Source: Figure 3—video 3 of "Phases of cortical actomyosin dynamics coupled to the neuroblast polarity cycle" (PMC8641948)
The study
The authors use rapid full-volume spinning disk imaging of neuroblasts (asymmetrically dividing neural stem cells) in third-instar Drosophila larval brain explants to ask how cortical actin and myosin II behave through the division cycle, and how this relates to the Par polarity protein aPKC.

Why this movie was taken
It is one of the drug treatments used to test the role of F-actin. Latrunculin A (LatA, 50 µM, 2% DMSO), which depolymerises F-actin, was added to the medium 2 min before the movie begins. Left panel: GFP-aPKC, expressed from its endogenous promoter (grey). Middle: mRuby-Lifeact, an F-actin sensor driven by insc-GAL4 in neuroblasts and their progeny (grey). Right: merge, aPKC green and Lifeact magenta. The caption describes maximum intensity projections of the cell's front hemisphere. The paper's figure frames from this movie place the apical region above and the basal hemisphere below. Sections were 0.5 µm apart, with volumes every 10–15 s; the printed clock (mm:ss) runs from 00:00 to 13:00. No scale bar is visible in the supplied frames.

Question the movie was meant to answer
How, if at all, does the distribution of aPKC on the neuroblast cortex change over time in the presence of LatA?

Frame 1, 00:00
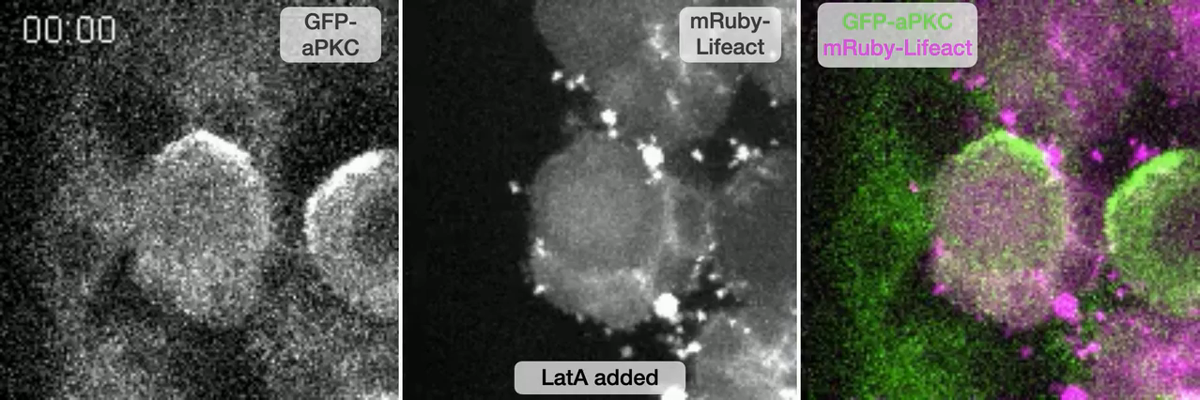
The neuroblast at the centre is a stem cell that divides unequally: its apical cortex is inherited by the self-renewing daughter, its basal cortex by a smaller daughter that goes on to differentiate. The kinase aPKC marks the apical side and drives fate determinants such as Miranda and Numb off the membrane there. In untreated neuroblasts, aPKC is largely cytoplasmic in interphase, reaches the apical membrane in prophase, is gathered into a cap by metaphase, and disperses as division ends. Cortical actin and myosin II flows are thought to do the gathering. LatA sequesters actin monomers, so filaments that turn over are not replaced. The test is whether an aPKC cap can keep its place without that network.

Two minutes into treatment, this cell is still polarised: GFP-aPKC forms a dense apical crescent that reaches further down the shoulder facing the neighbouring neuroblast, with weaker signal in the cytoplasm and little basal enrichment. The neighbour also carries a crescent, but around an aPKC-poor nucleus, so it is probably in prophase. The central cell shows no such clear nucleus, so it is probably at or past nuclear envelope breakdown. Lifeact is mostly diffuse, with no continuous cortical rim; a sharp line remains only where the cell meets its smaller neighbours, so the network is probably depleted but not gone. Bright Lifeact clumps persist around the cell, perhaps drug-resistant actin or aggregates. Polarity has therefore outlasted at least the early drug exposure.

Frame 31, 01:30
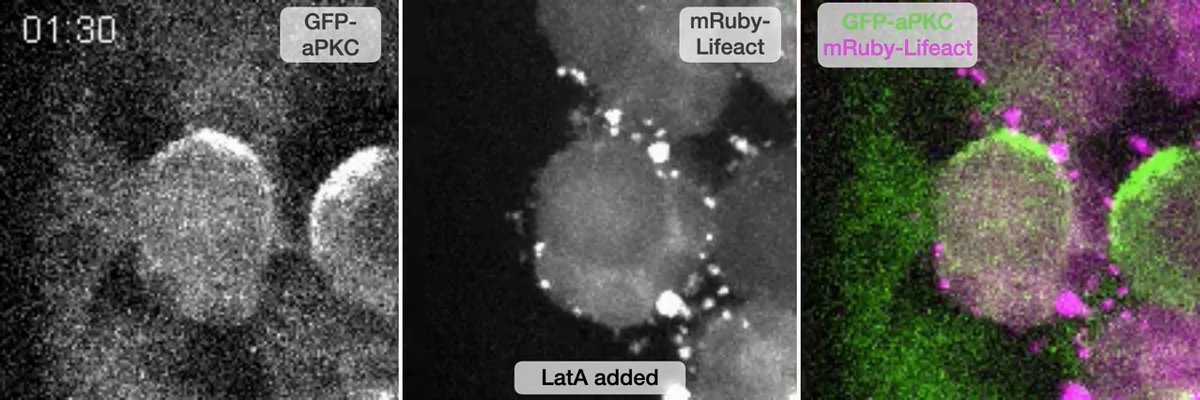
The neuroblast holds its aPKC cap while it and its neighbours continue to lose actin filaments. The sharp Lifeact line along the lateral contact with the adjoining cell blurs and fades, while the diffuse Lifeact in the cytoplasm falls only slightly. That argues for filament disassembly there rather than bleaching, and suggests that LatA was still taking effect when the movie began. The bright clumps persist, so they are poor indicators of the cortical network.

By 3.5 min in drug, GFP-aPKC still sits in a dense apical crescent with no basal enrichment. In the first minute the middle of the cell gains GFP-aPKC, as expected if the nuclear envelope has just opened and cytoplasmic aPKC is filling the nuclear space, though a small change in focus could look alike. The neighbouring neuroblast keeps both its crescent and its aPKC-poor nucleus. Cap retention therefore does not fail at once as actin is lost. aPKC may be held for a while by membrane binding and its Par partners, with slow lateral spread, or by residual filaments too sparse for Lifeact to reveal; this interval cannot separate these.

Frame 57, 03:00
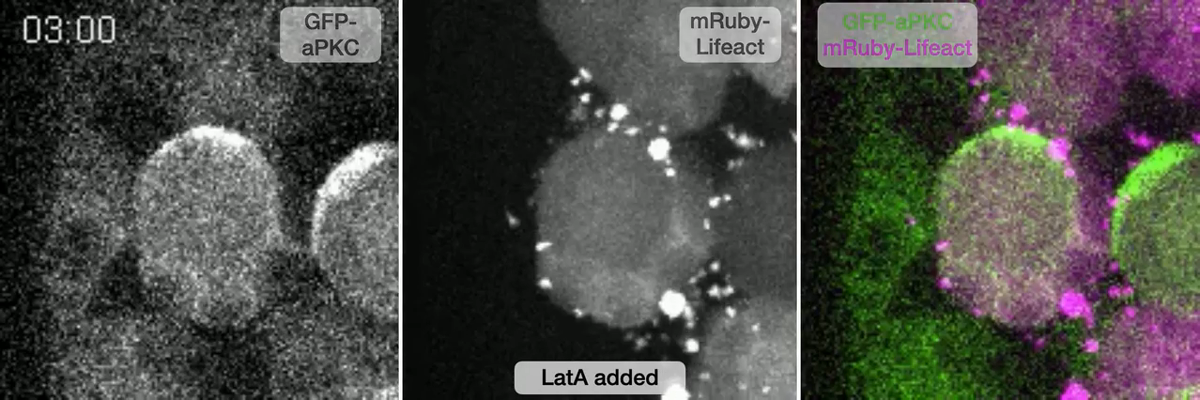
The neighbouring neuroblast enters mitosis proper: between about 01:45 and 02:15 its aPKC-poor nucleus fills with GFP-aPKC, from roughly half the cytoplasmic level to equal with it, as the nuclear envelope breaks down. This dates the cell's cycle and shows that five minutes in LatA do not stop mitotic entry. It keeps a dense apical cap throughout.

The central neuroblast also keeps aPKC at its apical pole. GFP-aPKC remains densest over the apical dome and grades into a thin, weak signal on the lateral membrane; the shoulder away from the neighbour gains a little, while the one facing it loses some, so the cap is becoming more symmetrical about the pole. No basal enrichment appears.

The apical end changes from slightly pointed to broader and smoother, perhaps because the membrane is relaxing as cortical tension falls, although continued mitotic rounding could look similar. Lifeact remains diffuse without a cortical rim, and the lateral contact stays faint, so no filament network has visibly recovered. The cap shows no abrupt collapse. If actin normally holds it together, loss of that restraint acts slowly here.

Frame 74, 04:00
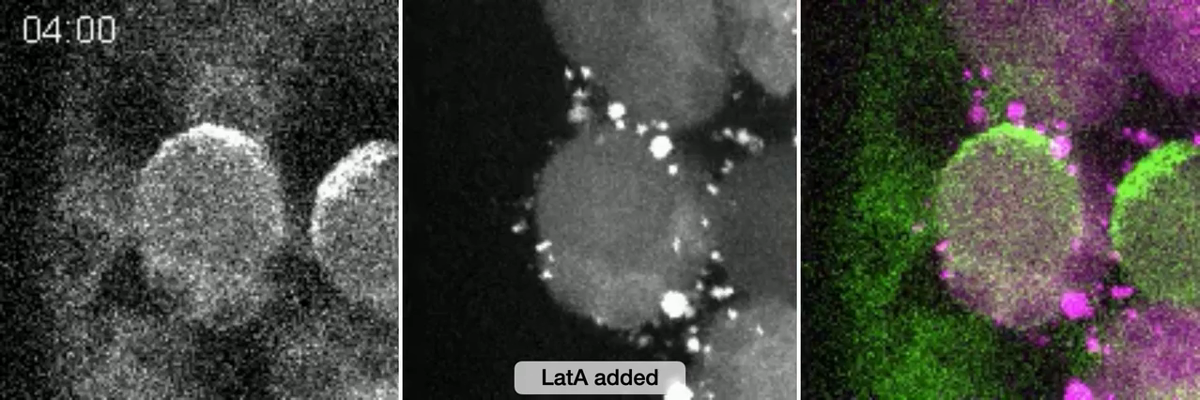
The neuroblast remains polarised six minutes into LatA, but aPKC is beginning to line membrane outside the cap. GFP-aPKC is still as concentrated over the apical dome as a minute ago, while a weak membrane signal stands out more clearly on both flanks, most visibly on the side facing the neighbouring neuroblast. The cytoplasm has meanwhile become dimmer, by about a quarter since the first minutes, with no comparable fading in surrounding tissue. There is still no strong basal enrichment, and the neighbour keeps its cap.

A rim that emerges as the cytoplasmic pool falls, without loss from the crest, suggests that some flank aPKC binds there from the cytoplasm rather than leaking from the cap's margin. Both routes may operate, and a projection cannot separate them. Lifeact shows no recovered cortical rim.

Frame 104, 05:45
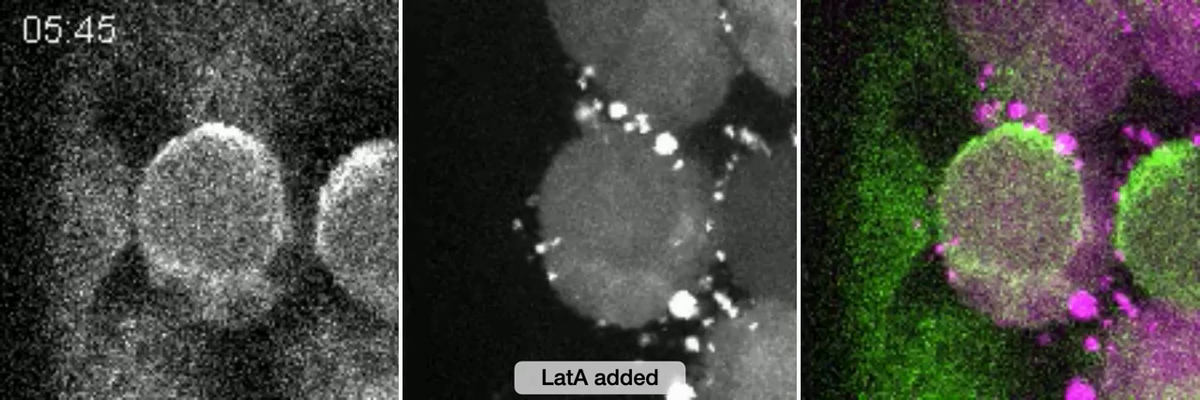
The neuroblast is now losing tight confinement of aPKC to its apical pole, nearly eight minutes into LatA. GFP-aPKC still peaks apically, with its densest patch shrinking only at the end of the interval, but a weak membrane rim now runs more continuously down both flanks. The cytoplasm dims a little further while the cell's total GFP-aPKC stays nearly constant, so aPKC is being redistributed onto the membrane rather than lost. The neighbouring neuroblast's dense cap weakens from about 05:00, some three minutes after its nuclear envelope broke down. The change is gradual, with no directed movement. It could come from lateral spread along a membrane no longer gathered by actomyosin flow, from binding of cytoplasmic aPKC to membrane that normally stays clear, or from both.

A faint GFP-aPKC band has also appeared along the basal edge. It could be aPKC reaching the basal membrane, but a curved boundary in Lifeact lies there too, so overlap with underlying cells, probably progeny, is equally plausible. Those cells form the basal bulge beyond the band. Lifeact shows no recovered rim.

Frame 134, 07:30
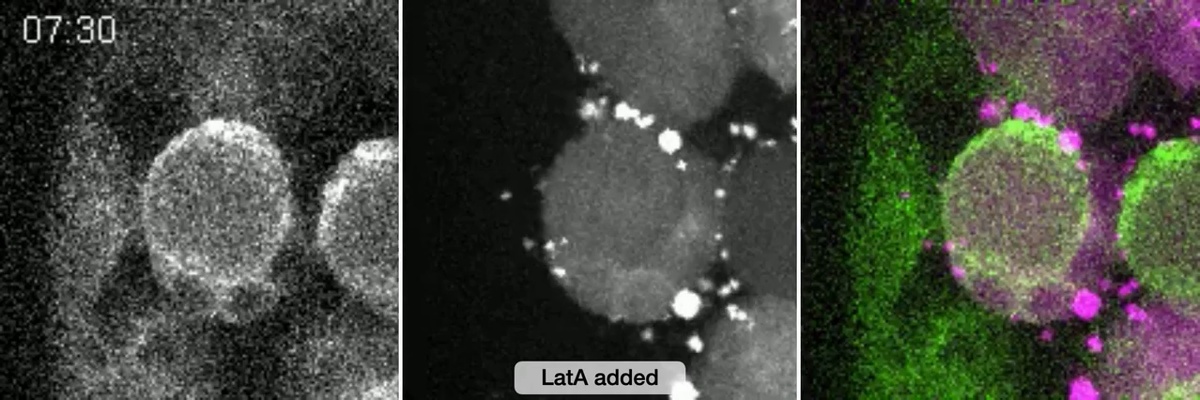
The neuroblast is losing the contrast between its apical and basal membrane, though polarity is not yet gone at 9.5 min in LatA. GFP-aPKC remains strongest at the apical crest, which is more uneven but not clearly weaker. The shoulder away from the neighbour has filled in, and the rim down both flanks now nearly joins the basal band to enclose the cell. That band persists from volume to volume and appears continuous with the flank facing the neighbour, which favours aPKC reaching the basal membrane. Overlap with an underlying cell still cannot be excluded.

The neighbouring neuroblast's cap is also weaker and patchier and extends along its side, so the loosening is not peculiar to one cell. Lifeact remains diffuse, with no cortical rim.

The slow, undirected change fits lateral diffusion plus exchange through the cytoplasm, without actomyosin to gather aPKC back. Normal dispersal at the end of division is a poorer fit for the neighbour, which is only about 5.5 min past nuclear envelope breakdown; an untreated neuroblast in the same study still holds a compact cap more than 7 min past it. The remaining apical excess suggests that Par-complex binding or slow mobility delays complete mixing.

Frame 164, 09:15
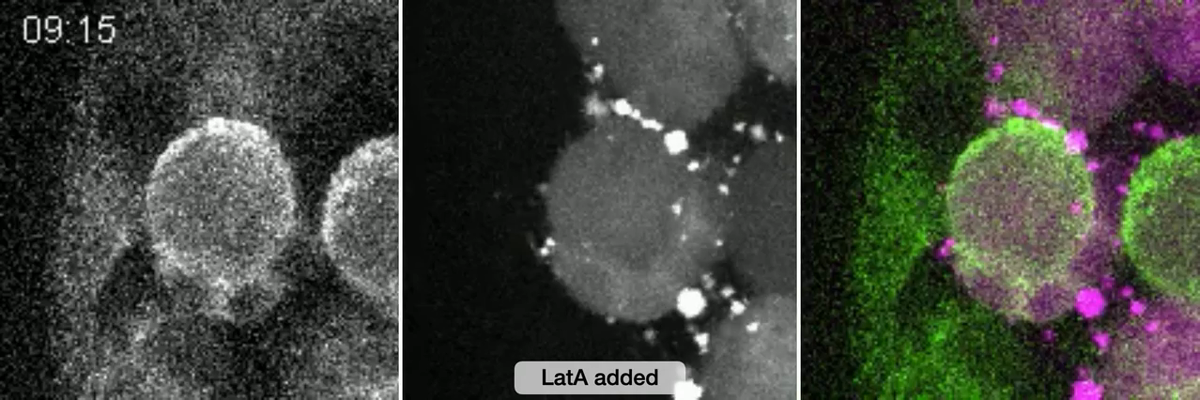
The neuroblast keeps an apical bias of aPKC 11 min into LatA while its rim continues to fill in slowly. GFP-aPKC still peaks over the apical crest and has not weakened there; the far shoulder and the flank facing the neighbour both become somewhat stronger, though the flank gain is only a little above the variation between volumes. The neighbouring neuroblast's remaining cap is weaker than before and drawn out along its side as a patchy membrane band. Continued mixing against residual Par-complex binding could produce both patterns.

The basal aPKC signal has become more diffuse and dips between small, Lifeact-positive, aPKC-poor bodies, probably progeny. That makes it less secure as evidence of basal membrane enrichment. Lifeact puncta appear near the lateral edge, but no cortical network returns.

The missing furrow says little about cell-cycle stage, because furrowing itself needs actin and LatA makes neuroblasts fail cytokinesis (PMC5783611). The lack of an obvious aPKC-excluding nucleus suggests continued mitosis, but the projection could hide one.

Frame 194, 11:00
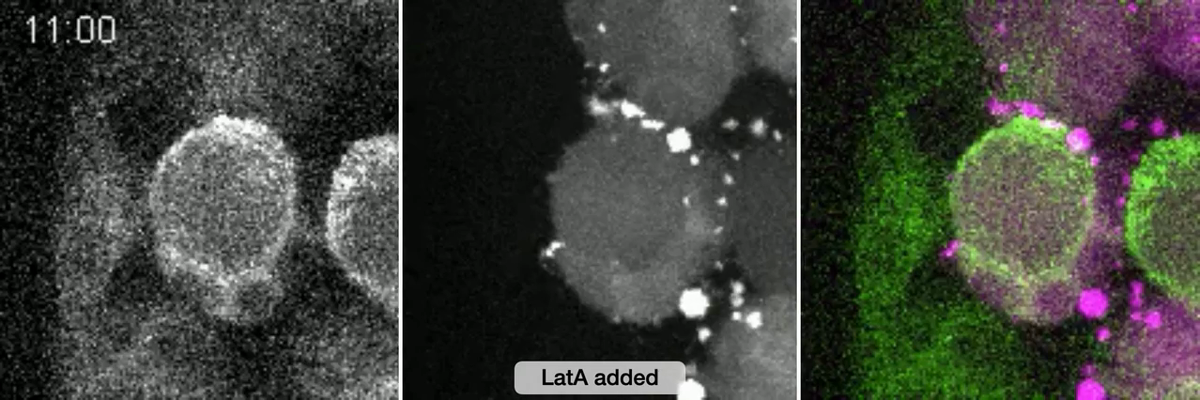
The neuroblast settles into a weakly polarised state, with aPKC spread around much of its membrane but still in excess apically 13 min into LatA. The crest and flank rim show no clear net change over this interval beyond the variation between successive volumes, so further loss of asymmetry is slow or has stalled. Residual Par-complex binding, exchanging with the cytoplasm, could sustain such a bias without actin flow. In other LatA-treated neuroblasts, aPKC in patches on membrane domains persists long after the diffuse pool has gone (PMC8174105).

The basal GFP-aPKC signal again forms an uneven band continuous with the flanks, curving over the small Lifeact-positive, aPKC-poor bodies beneath. It thus follows the interface with probable progeny, which keeps basal spread plausible but cannot show whose membrane carries it.

The neighbouring neuroblast's aPKC is broad but patchy, with dense areas persisting toward its apical side. Neither cell regathers a compact cap, and Lifeact shows no cortical rim, consistent with lost actin-dependent confinement. The shifting Lifeact puncta form no network.

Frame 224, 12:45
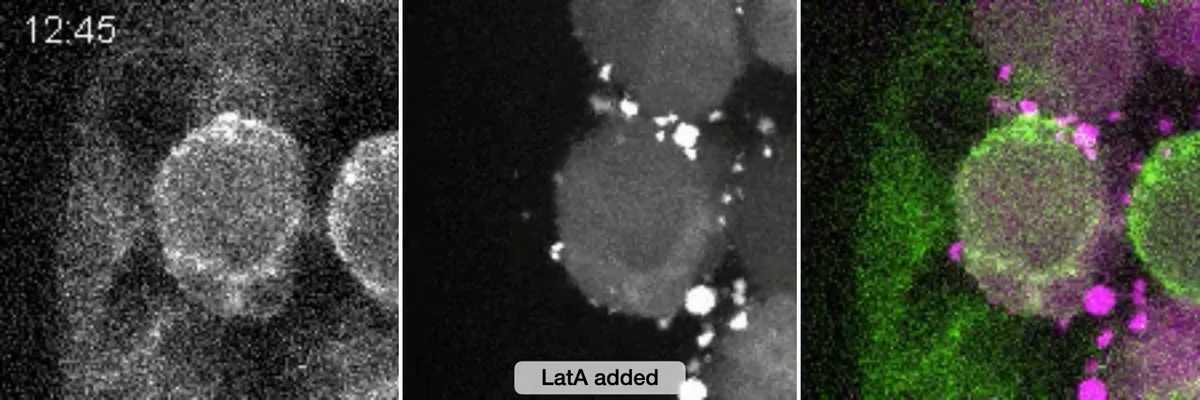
The neuroblast now begins to lose aPKC from its membrane, nearly 15 min into LatA. From about 11:30 GFP-aPKC fades along the crest and, more strongly, along the shoulder and flank facing the neighbour, where the rim's excess over the cytoplasm drops by about half. The cytoplasm does not dim, so bleaching alone is an unlikely cause, although a small focus change could contribute to the softer flank. The neighbouring neuroblast's rim fades over the same period. A modest apical excess remains, and neither cell regathers a cap.

In untreated neuroblasts cortical aPKC dissipates into the cytoplasm as mitosis ends, and LatA-treated metaphase cells also lose their patches eventually (PMC6524966). The neighbour is over 10 min past nuclear envelope breakdown, so this late fading may reflect mitotic exit rather than a further effect of lost actin.

A strand of GFP-aPKC runs from the basal band down between the small aPKC-poor bodies in volume after volume. Some of the basal signal therefore probably lies at contacts with or between progeny, which makes the flanks the safer evidence of spread. Lifeact puncta rearrange near the apical shoulder without forming a rim.

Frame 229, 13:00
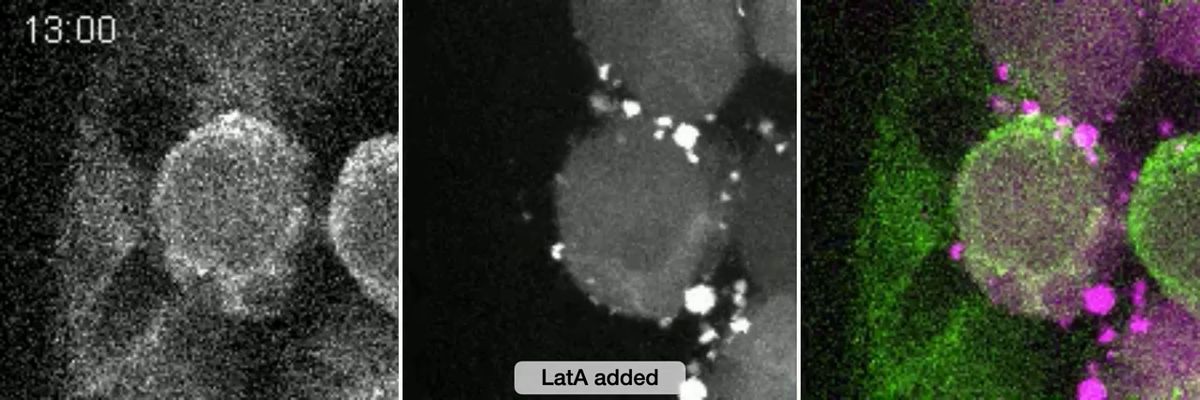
The neuroblast ends the movie 15 min into LatA with aPKC spread thinly around its membrane and a modest excess still at the apical pole. The change in these last 15 s is no larger than the usual variation between volumes, but it continues the fading of the past minute and a half: the crest and the neighbouring neuroblast's rim are both at their weakest here. The GFP-aPKC strand between the small basal bodies persists, and Lifeact again shows puncta and diffuse signal but no cortical rim.

The answer this movie gives is that aPKC can stay on the membrane for many minutes without a visible actin cortex, but is not kept tightly apical. Membrane binding therefore seems largely separable from confinement. Slow mixing against residual Par-complex binding, fed partly from the cytoplasm, remains the likeliest explanation for the spread. The movie stops while the remaining signal is still falling, so it cannot show whether the last apical bias disappears.

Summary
A neuroblast divides unequally by concentrating aPKC on its apical membrane, where the kinase excludes fate determinants. Work on untreated cells suggests that aPKC binds the membrane and that actomyosin flows gather it into a compact cap. LatA tests what persists as actin filaments disassemble.

At 00:00, two minutes into drug, the neuroblast already lacks a continuous Lifeact rim, yet GFP-aPKC forms a dense apical crescent. The last sharp Lifeact line, at the lateral contact, fades over the next 90 s, while the cap persists through 03:00. The neighbouring neuroblast's nuclear envelope breaks down at about 02:00. From roughly 04:00 to 07:30 aPKC loses confinement: signal appears down both flanks until it nearly surrounds the cell, while the crest keeps much of its strength and the cytoplasm has dimmed by about a quarter. Total GFP-aPKC in the cell hardly changes, so the new rim is probably fed partly from the cytoplasm and partly by spread along the membrane. From 09:15 to about 11:30 the neuroblast changes little, with a peripheral rim and an apical excess that Par-complex binding may preserve. After that the crest and one flank fade, as does the neighbour's rim. Neither cell regathers a cap or visibly furrows.

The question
With LatA, aPKC changes from a compact apical cap to a broader distribution around the membrane, then begins to fade. Compare 00:00 and 03:00, where the cap is dense, with 07:30, where the rim reaches both flanks, 11:00, where an apical excess remains, and 13:00, where it is weaker. Membrane association therefore outlasts visible cortical actin, but tight confinement does not.

The movie answers the descriptive question fairly clearly for the flanks, but only partly for the basal membrane, where progeny may contribute signal. On cause it is partial, with no vehicle control or pre-drug frame. Normal dispersal is a poor explanation for the early spread: the neighbour loosens from about 3 min after nuclear envelope breakdown, whereas an untreated neuroblast in a companion movie stays compact for more than 7 min. Neuroblasts treated with Cytochalasin D in companion movies keep an apical cap over a similar time, and colcemid-arrested neuroblasts, which cannot exit mitosis, also redistribute aPKC around the periphery in LatA (PMC5783611). The late fading could be mitotic exit.

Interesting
The neighbouring neuroblast's nucleus fills with aPKC in under a minute, between about 01:45 and 02:15. I am fairly confident this is nuclear envelope breakdown. The central cell's interior brightens in the first minute, perhaps the end of the same event; that is less sure. A histone or nuclear-envelope marker would date both.

The loosening aPKC looks uneven, with small dense patches along the crest at 07:30 and 11:00. They could be Par clusters that resist mixing: aPKC patches on membrane domains outlast diffuse aPKC in LatA (PMC8174105). Confidence is low here, given the noise. Bazooka/Par-3 and membrane co-labelling, plus photobleaching, would measure their lifetime and mobility.

Lifeact clumps persist at cell borders and above the apical shoulder while fine contact signal vanishes. Their persistence is clear; their nature is not. They might be stable actin, debris or sensor aggregates. Phalloidin staining, a second actin reporter and vehicle-treated brains would distinguish these.

